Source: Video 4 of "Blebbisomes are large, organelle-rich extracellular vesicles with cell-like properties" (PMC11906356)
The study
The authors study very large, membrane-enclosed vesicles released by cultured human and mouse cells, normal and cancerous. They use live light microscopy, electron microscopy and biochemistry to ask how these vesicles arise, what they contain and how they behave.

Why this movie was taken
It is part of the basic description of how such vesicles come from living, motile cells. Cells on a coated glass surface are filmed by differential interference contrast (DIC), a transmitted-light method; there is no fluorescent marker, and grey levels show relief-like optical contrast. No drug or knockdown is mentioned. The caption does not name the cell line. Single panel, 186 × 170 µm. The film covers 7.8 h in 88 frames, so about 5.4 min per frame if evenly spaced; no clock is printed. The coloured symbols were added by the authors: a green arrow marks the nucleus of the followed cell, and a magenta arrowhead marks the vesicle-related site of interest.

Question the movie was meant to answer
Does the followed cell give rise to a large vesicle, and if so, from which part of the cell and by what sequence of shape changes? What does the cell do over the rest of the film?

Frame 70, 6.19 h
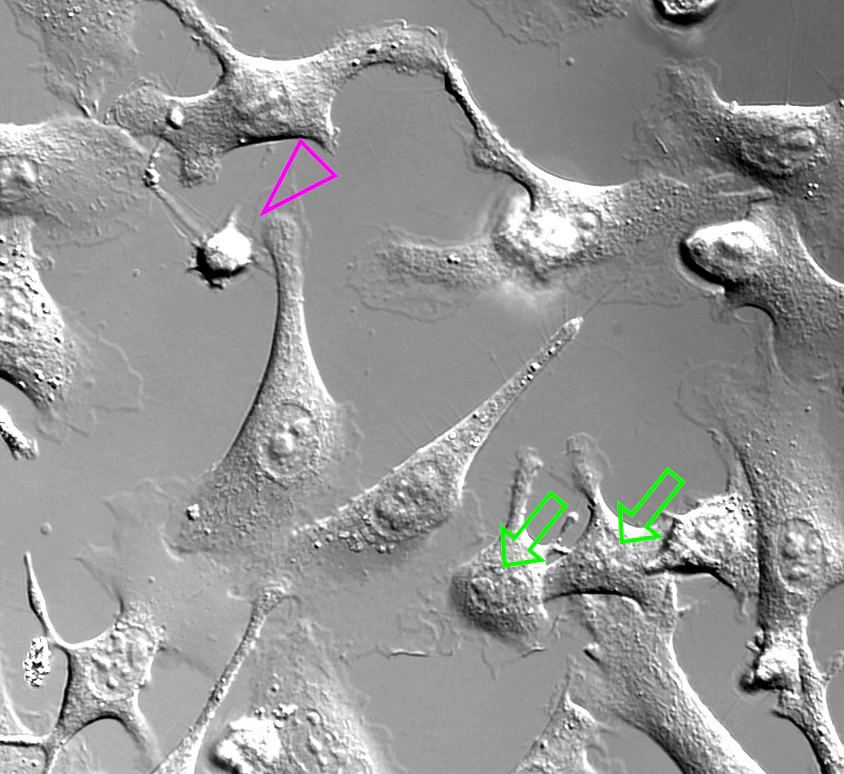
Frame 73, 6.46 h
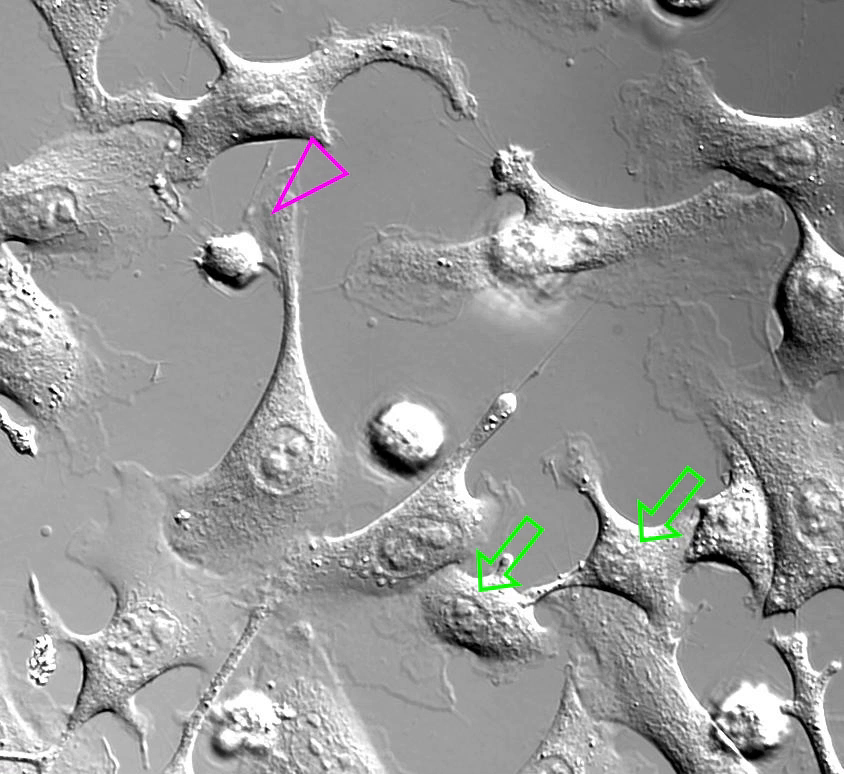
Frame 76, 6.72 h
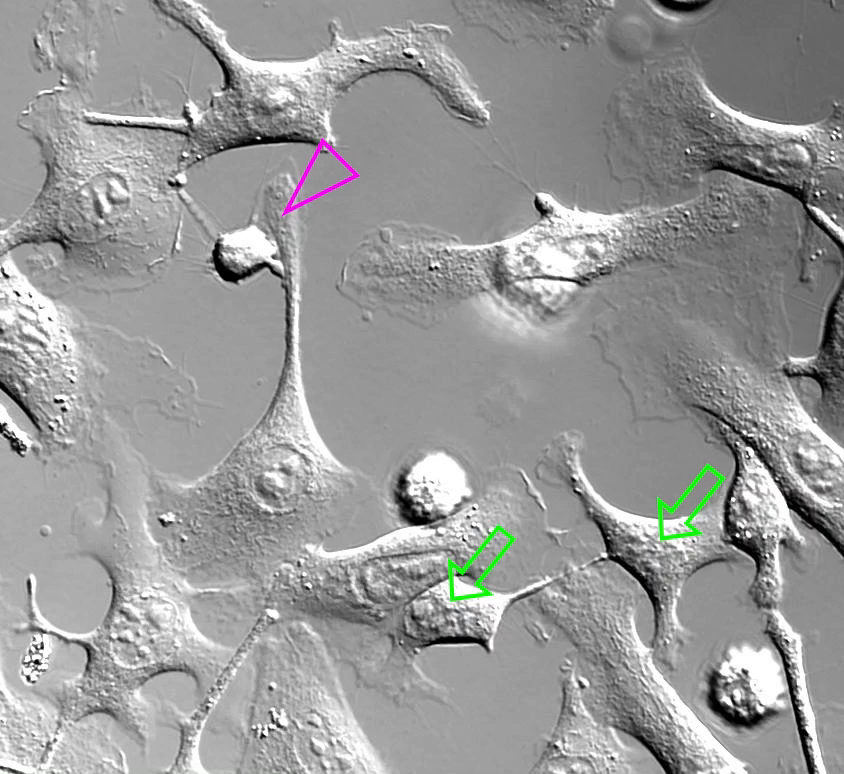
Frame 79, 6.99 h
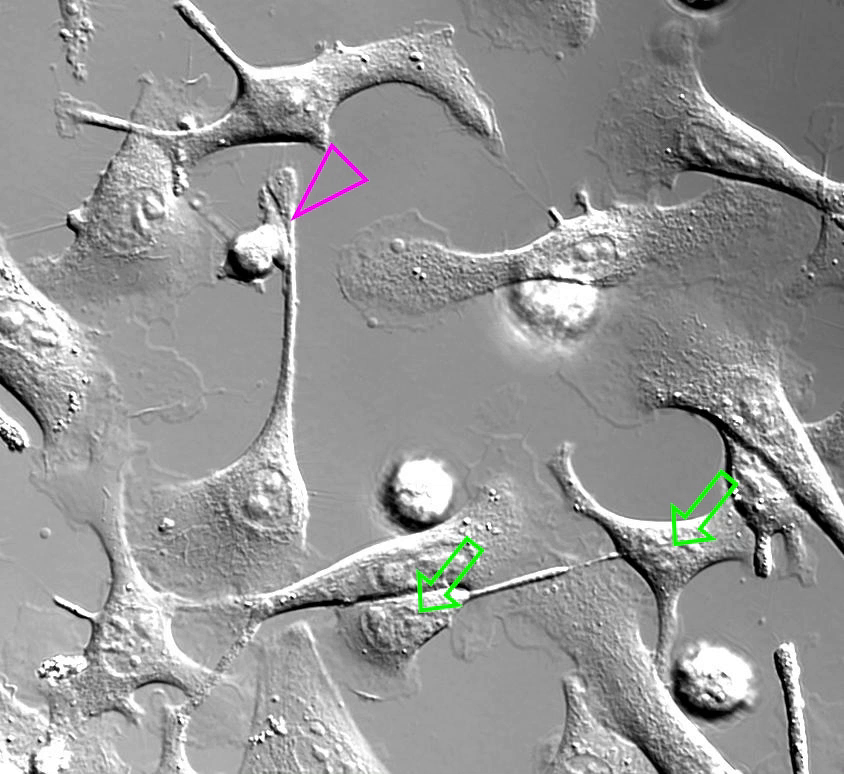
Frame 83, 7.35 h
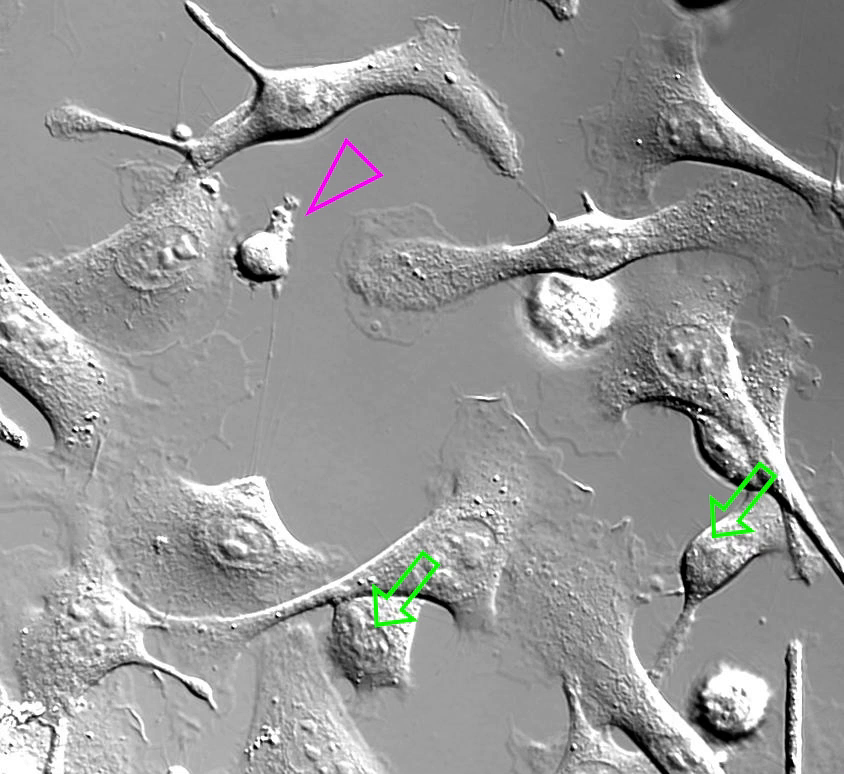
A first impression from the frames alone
The vesicle apparently keeps the tip of another cell's arm. Frames: the neighbour's arm lies against the vesicle until about 7.08 h, narrows at 7.17 h, and recoils about 40 µm by 7.35 h. A beaded cluster remains on the vesicle and condenses onto it. Inference: adhesion to an anchored vesicle may itself break other cells' protrusions, so one vesicle could gain material from two cells. The tip may only stick to the surface, and fusion is not shown. The cluster could also be retraction fibres left on the glass.

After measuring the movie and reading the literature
Cell arm pulls away from a vesicle
In one event, a neighbouring cell's arm stuck to a large released vesicle and then sprang back; most of what stayed behind was already a lobe joined to the vesicle, and whether a thin strip and a stub came from the other cell cannot be told without labels.

The test that would settle this, two labels for the two cells, cannot be run on unlabelled DIC. What follows rests on one event.

A neighbour's arm approaches the released vesicle from below. From frame 69 a fine mesh joins them, and by frames 72-79 a clear process runs between them. Contact is adhesive and lasts about an hour.

The first reader saw the arm recoil and a cluster remain. Both are real, but the order matters. At frame 77 a ring-like bleb sits on the vesicle top. By frames 79-80 a broad lobe, joined to the vesicle, stands beside the arm, which still has a rounded tip of its own. The main residue was therefore attached to the vesicle before recoil. At frame 81 the arm end has slid past the vesicle and is swollen, 4.0 to 6.2 µm wide. It travels about 66 µm over three intervals. This looks like a tip withdrawing, not a tip torn off.

Something extra is present. A ragged strip lies where the arm had been, and a tether snaps between frames 81 and 82, leaving a stub; fine fibres stay on the glass. DIC cannot say whether strip and stub belong to the neighbour or to the vesicle's own process.

Three findings go against my reading. Lobe and arm together fill the footprint of the arm's earlier fan, so the fan may have split. Strip and stub exceed what other arms leave. And vesicle area rose from 94-98 to about 122 µm² as contact began, for unknown reasons; at the recoil itself there is no clear step, 122 before and 127 after with about 10% noise.

The causal claim is untested. Three other arms in this movie recoil with no vesicle present, and all three leave only fine fibres by eye, one of them measured. Of five other movies opened, two show a cell touching and leaving a vesicle. In Video 3 no residue is seen and area stays near 44 µm². In Video 5 a thin link ends ambiguously. Isolated vesicles in Video 8 make lobes by themselves.

The source paper, where read, describes birth by retraction and uptake of small vesicles, not this contact; most Extended Data figures were not opened. Membrane left by retraction and membrane transfer between cells are known kinds (search openings only). Capture of the whole tip is very unlikely; retention of some foreign membrane is possible at about one in four.

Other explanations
Shares are for what the residue is and sum to 1 with the 0.65 above.
1. Arm's fan split lengthways, its left half stayed with the vesicle: 0.15. For: conserved envelope, diagonal crease at fr 77-79. Against: the lobe is continuous with the vesicle and rises from a bleb on it.
2. Only a small strip and/or tether stub of the neighbour is kept, beside the vesicle's own lobe: 0.12. For: strip in the arm's footprint, stub after the tether snaps, both shortening towards the vesicle. Against: a vesicle-arm process already existed at fr 72-79, so the stub may be the vesicle's own; no label.
3. The arm broke and its whole distal 25 µm was kept (first reader): 0.03. Against: thickened end, footprint emptied of bulk, no area step.
4. The whole residue is retraction fibres on glass: 0.05. For: fibres seen to fr 86. Against: the clump shortens onto the vesicle and the lobe is joined to it.
Separate causal claim, adhesion to the vesicle broke the arm: not shown. 3 of 3 other arms recoil without a vesicle, and contact in Video 3 ended without residue. It is not disproved, because a tether under apparent tension is seen.

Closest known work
Nearest opened: PMC11906356 (source). Same: the same movie and vesicle type, attached material left by retraction, uptake of small EVs. Differs: no contact with or gain from a neighbour's arm in what was read. PMC12540046 (commentary, opened by keyword): repeats EV uptake and secretion; no capture of protrusions in passages read. PMC12905855 (review, opened by keyword): bidirectional EV exchange; no such event in passages returned. Not opened, search openings only: PMC11473597 and PMC11081009 (migrasomes, retraction fibres left behind), PMC7956485 and PMC8151334 (trogocytosis, contact-dependent membrane transfer between cells). Left as new: one DIC sighting of a blebbisome tethered to a neighbour's arm through its recoil; transfer itself is not shown.

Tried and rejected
Area step as a sign of captured material: none at recoil, but noise of about 10% and saturation would hide a small gain, and the rise at contact onset is unexplained. In Video 3 a similar, not identical, segmentation gave means of about 44.4 µm² (fr 1-35) and 43.8 µm² (fr 87-110) around the sweep; this method was not shown to detect a known gain. Lobe height before fr 78 not trusted. Lower strip box not used as proof, since the vesicle enters it. Video 5 contacts judged by eye only. Whole-tip retention rejected from the thickened end.

